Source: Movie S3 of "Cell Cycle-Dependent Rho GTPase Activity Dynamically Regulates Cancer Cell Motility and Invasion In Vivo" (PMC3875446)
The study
The authors implant human cancer cells carrying the cell-cycle indicator Fucci into immunocompromised NOD/SCID mice, film the tumours in anaesthetised animals by intravital multiphoton microscopy, and examine how cell movement relates to the cell cycle.

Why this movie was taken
It supplies cell tracks for measuring speed. The cells are HCT116 human colon cancer cells. Green nuclei (mAG-geminin) are in S/G2/M, red nuclei (mKO2-Cdt1) in G1, yellow nuclei in early S; blue is collagen fibres (second harmonic signal). The text suggests a central tumour region; the implantation site is not stated for this movie. In tracked frames, green and magenta spots mark cells followed automatically with Imaris, and yellow lines are their paths; which spot colour marks which Fucci class is not stated. Single panel; the printed clock reads 00:00:00 in the first frame and 02:00:00 in the last. The sequence may be replayed, so the clock may restart. Scale bar 100 µm.

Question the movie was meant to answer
How do cells in different cell-cycle phases move within a living tumour, and do their speeds differ or not?

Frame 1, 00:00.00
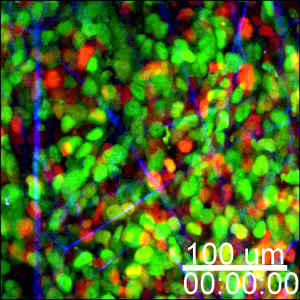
HCT116 colon cancer cells have built a crowded tumour in the mouse, threaded by collagen, and most of those in view are past G1. Each cell reports its phase through two licensing regulators destroyed at opposite times. SCF-Skp2 targets the Cdt1 probe once replication starts, so mKO2 accumulates only in G1, while APC/C destroys the geminin probe from late mitosis through G1, so mAG marks S/G2/M. Geminin-positive nuclei clearly outnumber Cdt1-positive ones here, suggesting an actively proliferating population, although S/G2/M may simply occupy more of this line's cycle. Nuclei carrying both probes are probably entering S, but some may be two nuclei overlapping in depth. Cells just out of mitosis carry little of either probe, so the dark gaps could hold early G1 cells as well as unlabelled host cells, vessels or matrix.

The phases are intermingled, so G1 and S/G2/M neighbours share much the same surroundings, which makes comparing their speeds fairer. Nuclei, roughly 15 µm across, sit nearly touching, and long, straight collagen fibres run between them, potentially serving as tracks or barriers. Some nuclei are elongated, perhaps from squeezing or crawling, but a single time point cannot show movement. The coming two hours will test whether cycle phase affects motility.

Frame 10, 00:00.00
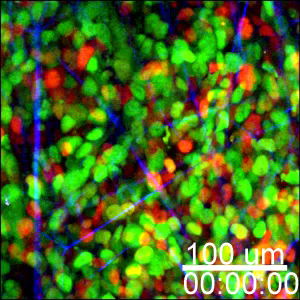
The tumour has not advanced: the clock still reads 00:00:00, and every HCT116 nucleus and collagen fibre keeps its place and probe level because the opening time point is being held. This stillness therefore says nothing about whether G1 or S/G2/M cells are motile.

The held view does bear on the earlier caution about double-positive nuclei. Beside the thick, straight fibre, a small Cdt1-bearing nucleus sits off-centre within the outline of a larger geminin-positive one. A single early-S nucleus should carry both probes throughout, so this pair is more likely a G1 cell and an S/G2/M cell stacked in depth. Other nuclei nearby show a more even mixture and remain better candidates for S-phase entry. Likewise, nuclei whose signal blends with the fibre probably lie above or below it, so apparent contact with collagen need not mean adhesion.

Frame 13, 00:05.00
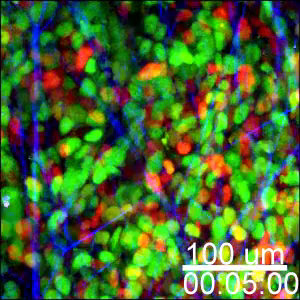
The HCT116 cells and their collagen mostly shift together over these first five minutes, so the tissue is being displaced more than individual cells are crawling. Cdt1-positive, geminin-positive and double-positive nuclei all move about 2 µm in nearly the same direction, as do the thick straight fibre and the junction where thinner fibres meet. Most neighbours keep their order. Breathing, pulse or slow tissue relaxation probably causes this, and it must be subtracted before G1 and S/G2/M speeds are compared.

The imaged depth seems to have changed too: part of the oblique fibre disappears while other fibres appear elsewhere, far too quickly for collagen to be assembled or degraded on that scale. The large geminin-positive nucleus that fades near the newly visible fibres has therefore probably left the sampled layer. APC/C can clear geminin within minutes at mitotic exit, but no division is visible there. No phase yet stands out as faster.

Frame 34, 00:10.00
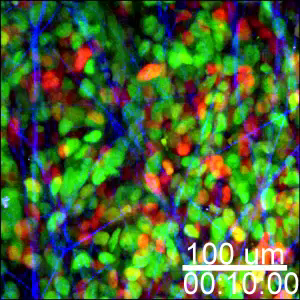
The tumour again shifts mainly as a tissue, with little sign that individual HCT116 cells crawl past one another. Cdt1- and geminin-positive nuclei near the thick straight fibre move sideways with it by about 1–1.5 µm, while the round Cdt1-positive nucleus near the centre moves about 1 µm in a different direction. The tissue is therefore probably deforming slightly, and subtracting one uniform drift may not isolate true motility. If mistaken for crawling, even 1 µm per five minutes would add 12 µm/h to every track.

Depth continues to change. Thin fibres appear in several separate places, and a geminin-positive nucleus brightens beside the Cdt1-positive cluster. Simultaneous entry into the sampled layer explains both better than new collagen and a geminin surge. Most recognisable nuclei keep their neighbours and probe balance, as expected when phases last hours. Any difference in motility between G1 and S/G2/M cells remains unresolved.

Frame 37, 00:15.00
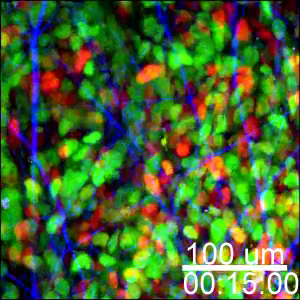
The tumour is still moving mostly as one tissue. Cdt1- and geminin-positive HCT116 nuclei, including the isolated round G1 nucleus near the centre, shift about 1–2 µm in broadly the same direction and keep their neighbours. With displacement shared across phases, G1 shows no visible speed advantage over S/G2/M.

The sampled depth has changed again, more widely than before. The thick straight fibre dims along its lower part while its oblique branch strengthens, and a long fibre emerges among the upper nuclei. The Cdt1-positive nucleus next to the right-hand oblique fibre brightens as that stretch of collagen changes, so depth explains this better than new Cdt1 or matrix remodelling.

A double-positive nucleus left of centre loses its outline and smears sideways with its dim neighbour. Nuclear envelope breakdown would release its probes, but an early-S cell is not expected to enter mitosis, so a depth change or image distortion is more likely.

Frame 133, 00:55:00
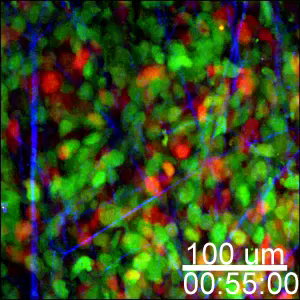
The tumour keeps sliding the same way until about 35 minutes and then settles, and no phase shows obvious migration. Followed nuclei, including the isolated round G1 nucleus, the small double-positive nucleus near it and the horseshoe-shaped geminin-positive nucleus, end about 1–4 µm away, with neighbours largely preserved. The small early shifts have added up to about 5 µm since the start and then stopped, which fits slow relaxation of the tissue better than jitter or persistent crawling. Crowding probably restrains these cells, although net displacement would miss back-and-forth motion.

The sampled depth changes mainly until about 35 minutes, then steadies. The thick fibre's oblique branch fades while a long, straight fibre emerges across the lower tumour. Short segments along this route were already visible, so existing collagen probably came into view. Both probes lose about a fifth to a quarter of their overall signal, and go on fading after the depth has steadied, so bleaching probably contributes and general dimming should not be read as cells changing phase.

The double-positive nucleus that smeared left of centre has a clear outline again, arguing against envelope breakdown. A double-positive nucleus near the lower right shifts toward geminin, perhaps as S phase begins and Cdt1 is degraded, though changing overlap remains possible.

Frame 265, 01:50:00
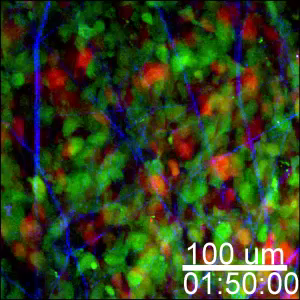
A few cells now break away from a tumour that otherwise moves as one tissue. In its upper left, a small geminin-positive nucleus works about 50 µm along a narrow gap between about 01:00 and 01:50, slowly at first, then about 30 µm in 15 minutes from 01:30. It passes neighbours that hardly move, so depth drift cannot explain it: this is probably a motile S/G2/M cell. A second small geminin-positive body appears to cross the upper tumour in bursts separated by pauses, though one step of about 30 µm leaves its identity uncertain. From about 01:25 a thin Cdt1-bearing body, stretched to nearly 30 µm, comes into view near the upper right, and after 01:40 it slips some 50 µm past other nuclei in ten minutes. That suggests a G1 cell squeezing along a channel, although leukocyte-like speed leaves a labelled host cell possible.

The other nuclei of every class hold nearly still until about 01:10, then end mostly 3–5 µm away in a similar direction, with the thick collagen fibre. The geminin-rich nucleus beside that fibre stays next to it.

From about 01:20 the thick fibre's lower part fades and its oblique branch returns, while the long lower fibre shortens to a stub, favouring reversible depth drift over remodelling. The isolated G1 nucleus dims and loses its round outline, probably through depth drift and bleaching. A double-positive nucleus near the lower right now favours Cdt1, opposite to S-phase entry, so the earlier proposed transition was probably changing overlap.

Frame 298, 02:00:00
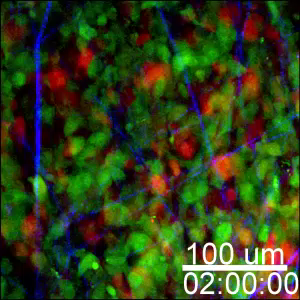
The stretched Cdt1-bearing body finishes crossing the upper tumour in these ten minutes, while the tissue around it barely moves. It covers roughly 30 µm more, shortens and ends against another Cdt1-positive nucleus that was already faintly visible, so the brightening there is at least partly an arrival. Such speed, about 3 µm per minute, is unusual for a carcinoma cell and nearer to that of leukocytes (in tumours, neutrophils have averaged 8.8 µm/min, PMC6603174). It may be a G1 cell in fast, amoeboid movement, or a host cell carrying the label. The small geminin-positive nucleus in the upper left rounds up and slows, moving about 7 µm, and the other moving geminin-positive body leaves the field at the top.

Everywhere else the cells ride the tissue. Cdt1-positive, geminin-positive and double-positive nuclei shift mostly 1–2 µm in broadly the same direction as the thick fibre, and the geminin-rich nucleus still sits beside it. The thick fibre's oblique branch fades as its lower part faintly returns, and the long fibre across the lower tumour re-emerges along its former path; collagen that disappears and returns in the same place is being moved in depth, not remodelled.

The isolated G1 nucleus stays dim and uneven, shifting only about 1 µm, so its earlier fading is not reversed. With the probes fading overall, bleaching, depth drift and overlap remain likelier than Cdt1 loss. After two hours motile cells are rare and appear in both classes; a difference among the rest would need drift-corrected tracks.

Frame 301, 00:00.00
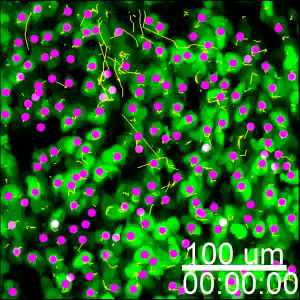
The sequence has restarted at time zero, probably in the same tumour, so the jump in geminin signal and the loss of Cdt1 and collagen are a change in display, not S-phase entry or matrix loss. The magenta spots mostly sit on geminin-bearing nuclei, so these are probably the S/G2/M cells; spots over dark areas may mark dim or deeper ones.

The paths, apparently drawn in full already, suggest that most of these cells stay within a few micrometres, consistent with crowding plus the shared tissue drift. A minority, clustered above and left of the tumour's centre, have paths of tens of micrometres, while close neighbours barely move. Uniform drift cannot produce that contrast, and the longest paths run where geminin-positive nuclei were seen travelling in the first run, so at least some belong to truly motile cells. However, some straight stretches reach 30–50 µm in a single line, and could be different nuclei linked as depth shifted. Without matching G1 paths, the phases cannot yet be compared.

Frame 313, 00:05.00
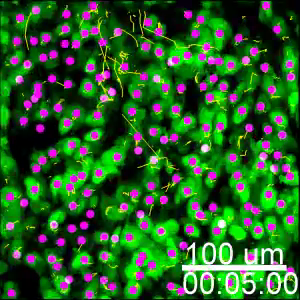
The tumour is again displaced mainly as a tissue, while few S/G2/M cells show movement of their own. Most tracked geminin-bearing nuclei shift about 1–2.5 µm in nearly the same direction and keep their neighbours, matching the early drift seen in the first run and supporting a replay of the same recording. The paths stay fixed as the nuclei move, confirming that they show complete histories.

Some larger steps probably reflect tracking. Left of centre, a marker moves about 6 µm from the edge to the middle of a nucleus that itself moves much less. Right of and above centre, a marker reappears about 10 µm away within the same bright patch, equivalent to 120 µm/h, with no nucleus seen to make that step. Markers also appear where none were before, probably as nuclei enter the sampled layer. A long path therefore counts as migration only where a nucleus is seen moving along it, as in the first run. A few nuclei move against the drift, but five minutes cannot establish migration.

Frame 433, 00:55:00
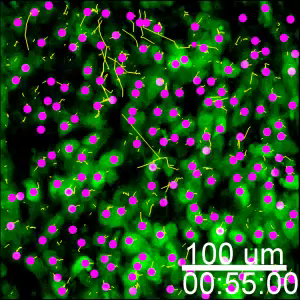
The S/G2/M cells mainly ride a shared tissue displacement that slows after about 20–30 minutes, with little evidence yet that they migrate through the tumour. Many geminin-bearing nuclei end about 3–5 µm away in a similar direction, keeping their neighbours. Left uncorrected, this drift alone would give a net speed near 5 µm/h.

Geminin signal falls by about a quarter across the tumour, most of it by 30 minutes, and several tracked nuclei disappear from its upper left. Because APC/C clears geminin cell by cell at mitotic exit, so broad a fall more likely reflects bleaching together with the depth drift of the first run; no division is evident.

The long paths above and left of centre are barely used in this hour: most spots along them move only with the tissue, as expected if the nuclei seen travelling there in the first run set off mainly after about 01:00. At their lower end, a dim geminin-positive cell loses its spot while another sits about 9 µm away over darkness. That looks like a switched identity, which would inflate S/G2/M speed.

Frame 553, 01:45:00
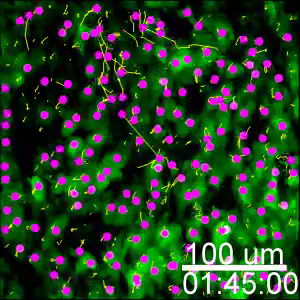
A few S/G2/M cells now migrate, while the rest are carried by the tissue. In the upper left, a marker climbs the long, steep path together with a small geminin-positive nucleus that is visible at every step: it creeps about 18 µm from 01:05 to 01:30, then covers about 30 µm by 01:45, or roughly 120 µm/h. Neighbours only a nuclear width away stay put, so this is movement of one cell, fast for a carcinoma cell, and the long path is real at least here. Its compact outline would suit a cell squeezing along a gap.

A second geminin-positive body travels across the upper tumour in bursts, but between 01:40 and 01:45 it would have to step about 30 µm, so two bodies may have been linked. The long straight stretch near the centre is still unsupported: markers sit at both ends, one over darkness, and no nucleus is seen crossing between.

Most other nuclei hold nearly still until about 01:10, then end about 2–5 µm away in broadly the same direction, beside their old neighbours, repeating the first run's late shift. Markers line up along the edge that drift would bring into view. Some patches gain a second marker while keeping their geminin; APC/C should clear it at mitotic exit, so neighbours or split detections are likelier than daughters.

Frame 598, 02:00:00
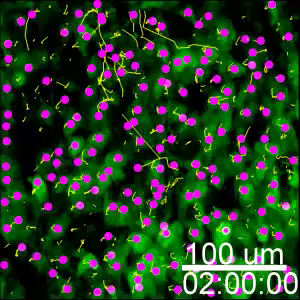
The moving S/G2/M cells slow or leave, and the rest are still carried by the tissue. In the upper left, the small geminin-positive nucleus that climbed the long path separates from a brighter neighbour, rounds up and moves only about 10 µm more. The other moving geminin-positive body goes out of the field at the top. Most recognisable geminin-bearing nuclei shift about 1–3 µm in nearly the same direction over 15 minutes, keeping their neighbours, and new markers appear along the left edge, which that drift would bring into view.

Near the centre, a marker runs about 22 µm along a side branch in ten minutes, roughly 130 µm/h, then stops. The large geminin-positive mass it leaves bulges on that side at 01:50, and at 01:55 a small geminin-positive body lies under the marker, dimming by 02:00. A small cell may have emerged from behind the mass, or a deeper one may have come into view and been linked; one brief appearance cannot decide. It keeps its geminin, so it is not evidence of mitotic exit.

A few bright patches gain second markers without losing geminin, so mitosis is not evident. Any fair phase comparison still needs matching G1 tracks.

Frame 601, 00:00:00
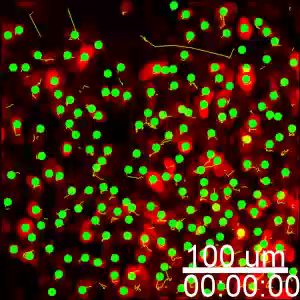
The recording has restarted for the other half of the comparison. These spots mostly sit on Cdt1-bearing nuclei, so they probably follow the G1 cells, and the loss of geminin is a change of display, not cells leaving S/G2/M. Assuming the paths again show full histories, most G1 cells also stay within a few micrometres, like most S/G2/M cells, as expected if crowding and tissue drift affect both.

Fewer G1 paths are long: about three stand out, against about ten for S/G2/M, though detection and linking could contribute. The longest, about 90–100 µm, spans the upper tumour along the route taken by the stretched Cdt1-bearing body in the first run, and close to where a long S/G2/M path also ran. Cells in both classes may therefore use the same passage.

Many markers cover faint nuclei or darkness, perhaps early G1 cells still accumulating Cdt1 or deeper nuclei. Markers are at least comparably numerous here, so my earlier geminin-heavy count may partly have reflected probe brightness.

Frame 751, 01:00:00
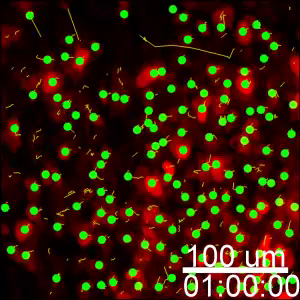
The G1 cells also move mainly with the tumour, drifting early and then almost stopping. Most recognisable Cdt1-bearing nuclei end about 2–5 µm away in a similar direction, mostly within the first 20–30 minutes, and keep their neighbours. This matches the size and timing of the S/G2/M shift, so both classes probably ride the same tissue displacement.

Cdt1 signal dims broadly and many spots vanish, especially at lower left. SCF-Skp2 clears Cdt1 cell by cell at S-phase entry, so bleaching and depth drift are likelier than synchronous entry.

One spot in the broad Cdt1 patch right of centre moves roughly 13 µm, exceeding the drift, but most of that comes in 20 minutes, starting near 50 µm/h. A detection sliding between overlapping nuclei is likelier than crawling. No spot travels the longest path during this hour, as expected if its cell is the stretched Cdt1-bearing body, which came into view only late in the first run.

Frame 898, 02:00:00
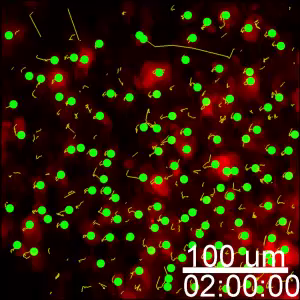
One G1-labelled cell now travels the longest path, while the other G1 cells finish the run carried by the tumour. From 01:20 to 01:40 its marker waits near the right end, where a thin Cdt1-bearing body is stretched to nearly 30 µm. The marker then advances about 34, 21, 16 and 14 µm in successive five-minute steps, and the Cdt1-bearing body can be found at each stage: beside a Cdt1-positive nucleus at 01:45, stretched across the dim gap at 01:50, and against another faint Cdt1-positive nucleus by 01:55–02:00. A body was therefore seen crossing, so a linking error does not explain this path, although it may have merged with a second nucleus at the end.

Its peak of about 7 µm per minute is several times faster than breast cancer cells on narrow fibres (about 1.2 µm/min, PMC8234170) and close to neutrophils in tumours (8.8 µm/min, PMC6603174). It could be a G1 cancer cell moving like an amoeba along a channel, a cell carried by flow, or a host leukocyte carrying the label; the movie cannot say.

Most other Cdt1-bearing nuclei drift gradually about 4–7 µm in a similar direction over the hour, beside their old neighbours. The Cdt1 patch right of centre brightens from about 01:20 and later carries two adjacent markers, probably through depth drift and overlap rather than division. Apart from rare movers, neither class looks faster by eye.

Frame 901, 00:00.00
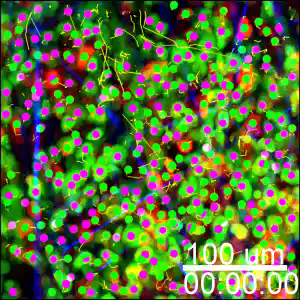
The recording has restarted with both probes, collagen and both sets of tracks combined, so the geminin and fibres have been redisplayed, not rebuilt by the tumour. The overlay strengthens the earlier assignment: the clearest Cdt1-only nuclei carry green spots, while many strongly geminin-positive nuclei carry magenta ones. Tracked G1 and S/G2/M cells intermingle, often within one nuclear width, so they share crowding, collagen and tissue drift, making this a reasonable local comparison.

Most paths of both classes remain short. The longest cluster in the upper tumour, where the long G1 path lies beside and partly across S/G2/M paths. Because moving bodies carrying each probe were seen on these routes, the shared location suggests a locally looser region or passage that lets cells of either class through, although some stretches may still be linking errors.

The classes are not cleanly separate: some double-positive or geminin-bearing patches carry both spot types. Early-S cells or nuclei stacked in depth may be counted twice, which could blur any speed difference.

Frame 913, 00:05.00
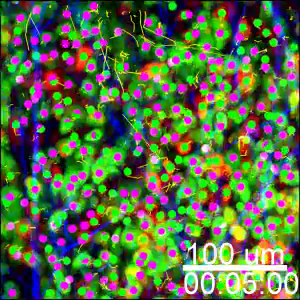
The tumour repeats its opening drift, and with both sets of tracks overlaid, G1 and S/G2/M cells can be seen riding it together. Neighbouring green-spotted Cdt1-positive and magenta-spotted geminin-positive nuclei mostly shift about 1–2 µm in a similar direction, and the thick collagen fibre shifts by about as much. That equals 12–24 µm/h if mistaken for crawling, but it would inflate both classes alike and so need not create a phase difference.

The sampled depth changes as in the first run: the oblique fibre loses its upper stretch while fibres appear beside the thick fibre and near the right edge. Markers of both classes vanish near the thick fibre, and S/G2/M markers appear among the long upper paths without a nucleus seen arriving. Tracking gaps from depth therefore affect both phases. A few markers step about 3 µm against the drift, too little in five minutes to separate crawling from centring error.

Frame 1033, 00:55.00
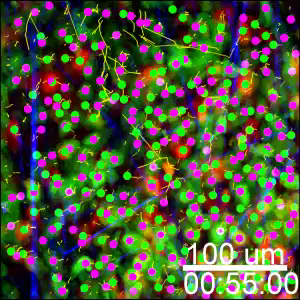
The tumour again carries G1 and S/G2/M cells together, and neither class outruns the other. The isolated G1 nucleus, another clear Cdt1-positive nucleus in the upper left and several geminin-positive nuclei left of centre end about 3–5 µm away in nearly the same direction. This shared displacement, mostly early, points to tissue motion rather than phase-specific crawling. The long fibre across the lower tumour re-emerges by about 35 minutes, consistent with the same depth change.

Class assignment looks less secure. Below the long upper paths, the dim geminin-bearing nucleus that loses its S/G2/M marker ends with a G1 marker, while an S/G2/M marker sits about 9–10 µm away. Passing from S/G2/M to G1 requires mitosis, and none is seen; overlapping cells or mixed probes are likelier. Near the centre, an orange Cdt1-rich nucleus stays bright but loses its G1 marker by about 45 minutes, so depth loss does not explain every tracking gap.

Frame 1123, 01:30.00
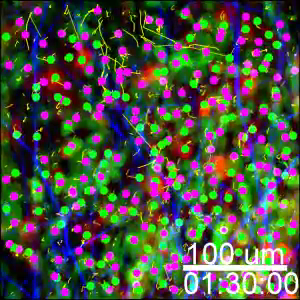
The tumour holds nearly still until about 01:10, then shifts and tilts through the sampled layer, carrying most G1 and S/G2/M cells together. Clear Cdt1-positive nuclei end about 2–5 µm away and geminin-positive neighbours about 3 µm, in broadly the same direction. Meanwhile the thick fibre's lower part fades, its oblique branch returns and collagen emerges left of and below the centre, repeating the first run's depth change.

A few cells depart from this. The small geminin-positive nucleus on the long upper-left path gains about 20 µm on its neighbours by 01:30, and another small geminin-positive body crosses part of the upper tumour in steps, pausing for about 20 minutes between them. The stretched Cdt1-bearing body is in view near the upper right by 01:30 but has hardly moved.

The orange Cdt1-rich nucleus near the centre seems to vanish by 01:20 only because markers cover it; the unmarked first run shows it still present, fading slowly. The Cdt1 patch to its right brightens although it has lost one of its G1 markers, so tracking gaps again do not simply follow signal.

A G1 marker left of centre moves about 10 µm over a dim area between 01:00 and 01:05, while the tissue is still, then rides with it. With no nucleus seen moving there, a switched identity is likelier than crawling.

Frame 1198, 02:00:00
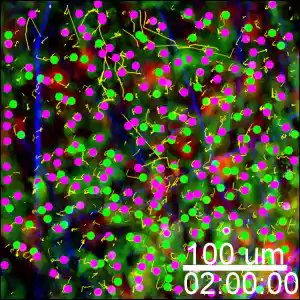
The tumour carries most G1 and S/G2/M cells together to the end, while a few labelled cells of each class travel much farther. Clear Cdt1-positive nuclei and several geminin-positive neighbours shift about 2–4 µm in the same direction. The thick fibre moves about 2 µm with them, and the geminin-rich nucleus stays beside it. Its oblique branch fades while another fibre emerges in the upper tumour by 01:55, consistent with depth drift.

The extreme tracks fare differently when checked against the cells. The small geminin-positive nucleus advances about 40 µm up the long upper-left path by 02:00, most of it before 01:45, so that S/G2/M track is real. The G1 marker that leaves the right end of the longest path follows a stretched Cdt1-bearing body over 80 µm; this too is real movement, but so fast that a host cell or passive transport cannot be excluded. The S/G2/M marker at the end of the central side branch remains doubtful, because its small geminin-positive body is seen only briefly.

On the horseshoe-shaped geminin-positive nucleus, overlapping G1 and S/G2/M markers become S/G2/M alone by 01:45, so classification is ambiguous there. New left-edge markers are mostly S/G2/M; drift alone should bring in both classes, so uneven detection probably contributes. For the crowded majority, any modest difference remains unresolved by eye.

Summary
HCT116 cells form a crowded tumour threaded by collagen, with cycle phases intermingled. Fucci reports phase through timed protein destruction: SCF-Skp2 removes the Cdt1 probe as S phase begins, and APC/C removes the geminin probe from late mitosis through G1. Cdt1-positive nuclei are therefore in G1, geminin-positive nuclei in S/G2/M, and true double-positives in early S.

The same two hours play four times: both probes, S/G2/M tracks, G1 tracks, then all combined. Each time the tumour moves mainly as a tissue. Nuclei of every class and collagen drift together by about 5 µm in the first 35 minutes, stay nearly still until about 01:10, then slide about 4–5 µm another way, probably through slow tissue relaxation. Fibres fade and return as the sampled depth changes, while both probes fade steadily, probably in part by bleaching. Most nuclei keep their neighbours, probably because crowding restrains them. A few do not: mostly after 01:00, small geminin-positive nuclei and one stretched Cdt1-bearing body travel tens of micrometres through the upper tumour. No division or complete phase transition could be followed convincingly.

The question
The movie answers partly. For the crowded majority, G1 and S/G2/M nuclei do not differ measurably here: once local tissue drift is subtracted, both typically shift about 1 µm in 20 minutes and under 2 µm in 50 minutes. The phases differ, if at all, in a rare motile minority. S/G2/M has more long paths, about ten against about three obvious G1 ones, and at least one is clearly real: a geminin-positive nucleus moves about 60 µm between 01:00 and 02:00, at up to roughly 120 µm/h. This fits a more mobile S/G2/M minority. But the longest path is in the G1 set, and a Cdt1-bearing body is seen travelling it between 01:40 and 02:00, so motility is not exclusive to S/G2/M. Movers are few, some other long stretches may be linking errors, and one tumour cannot settle how common they are in each phase.

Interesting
1. The movers of both classes share the dim upper tumour and run along overlapping routes. This could be a looser region, vessel border or channel between tumour cells. I am confident that they move, but not what guides them. A vascular dye, a membrane label and faster volumetric imaging would show the route.

2. The Cdt1-bearing body is thin, nearly 30 µm long and peaks near 7 µm/min, above breast cancer cells on narrow fibres (1.2 µm/min, PMC8234170) and close to neutrophils in tumours (8.8 µm/min, PMC6603174). It could be an amoeboid G1 cell, a cell carried by flow, or a host phagocyte carrying the label. Confidence in any one is low. A human-specific nuclear label and labelled host leukocytes would separate them.

3. No clear mitosis is seen although many cells carry geminin. Mitoses may be hidden by probe dispersal, depth drift or five-minute sampling, or many cells may be held in S/G2. I am fairly sure none is obvious, but unsure why. Histone-labelled chromosomes, phospho-histone H3 staining and EdU pulses would distinguish these.

4. The geminin-rich nucleus beside the thick straight fibre stays there for two hours. Collagen may anchor or confine cells here instead of guiding them, but nuclear position does not prove contact. Confidence is low from one cell. Membrane labelling, integrin blockade and drift-corrected tracking near and far from fibres would test it.

